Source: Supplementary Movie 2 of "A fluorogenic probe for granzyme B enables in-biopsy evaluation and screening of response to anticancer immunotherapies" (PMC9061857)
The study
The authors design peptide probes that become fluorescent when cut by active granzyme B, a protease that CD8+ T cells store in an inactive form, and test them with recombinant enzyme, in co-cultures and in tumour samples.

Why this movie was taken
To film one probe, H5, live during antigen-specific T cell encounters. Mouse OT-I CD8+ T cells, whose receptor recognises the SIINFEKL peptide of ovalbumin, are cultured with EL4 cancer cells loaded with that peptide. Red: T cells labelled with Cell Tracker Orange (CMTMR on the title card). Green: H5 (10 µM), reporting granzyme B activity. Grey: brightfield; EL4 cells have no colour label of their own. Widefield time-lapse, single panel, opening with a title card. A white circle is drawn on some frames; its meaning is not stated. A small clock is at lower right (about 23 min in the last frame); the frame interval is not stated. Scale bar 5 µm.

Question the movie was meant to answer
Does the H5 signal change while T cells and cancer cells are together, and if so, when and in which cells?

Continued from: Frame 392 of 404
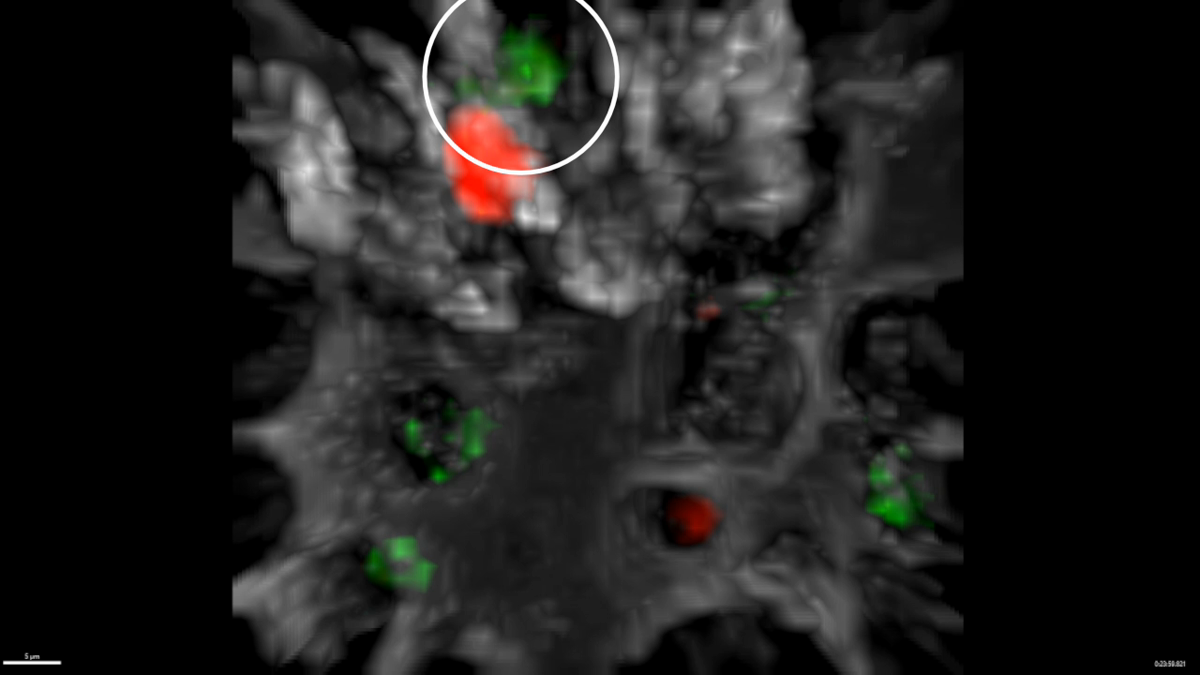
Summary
OT-I T cells recognise SIINFEKL on EL4 cells. In other work, they then release perforin and granzyme B, and perforin lets the protease into the target's cytosol, where it triggers apoptosis. H5 reports that activity.

The cells are sampled once a minute from 0 to 24 min. At 0 min, T cells already lie among presumed EL4 cells, a few of them H5-positive. Between two large T cells, an unlabelled cell shows an H5 patch at 2 min that falls to specks at 3 min. Signal spreads dimly at 4 min and is strong by 5 min, about twelve times the 3 min level, against the lower T cell. The rise then stops, and H5 stays high with fluctuations until about 22 min, dimming at 23–24 min. The lower T cell stays beside this target throughout, centres roughly 7–10 µm apart. Lobes come and go, but overlying cells and the turning view explain at least some of them. Neither rupture nor death is established.

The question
The movie answers this partly. H5 does change: it rises in one CMTMR-negative, presumably EL4, cell between 3 and 5 min (compare frames 77, 92 and 107), then persists for about 19 min (frames 197, 287 and 392). The rise far exceeds the two- to threefold swings that other H5-positive cells show as the view turns. The signal lies mainly in the target, as expected for delivered granzyme B. The lower T cell shows only brief mixed-signal spots near the border; the upper T cell, away from the target, carries small ones at many time points up to 16 min, which may be granule-associated activity, engulfed probe or overlap. First contact is not seen, so the delay from contact to activity cannot be measured. The attacker is probably the lower T cell, but a dim middle one was not excluded. One encounter, with no unloaded-target, granzyme B-deficient or inhibitor control, cannot prove that granzyme B cut the probe.

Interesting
1. The target keeps strong H5 for about 17 min after the rise, but this does not show that its membrane is intact. In the companion movie, an H5-positive cell beside a T cell, presumably the original target, takes up a dead-cell dye only about 4.3 h into the recording, over 3 h after H5 became strong, and still carries H5 around the dye. Confidence: high for retention, low for late leakage here. Test with a caspase reporter, annexin V and a dead-cell dye in fixed-view imaging.

2. The lower T cell remains beside its H5-positive target for about 19 min. This need not be delayed detachment: an OT-I T cell filmed after killing began reversing its polarity at 17–21 min and left at about 31 min (PMC4448150). Crowding may also hold the pair together. Confidence: high for proximity, low for cause. Test by longer imaging of synaptic actin, with and without caspase inhibition, at lower density.

3. An H5 patch appears at 2 min and shrinks before the main rise, perhaps an early small delivery or protease held in endosomes. Confidence: low, because a turning view alone changes other H5-positive cells by similar factors. Test by pairing H5 with target calcium imaging, to mark perforin pores, and labelled granules, using perforin-deficient T cells as a control.

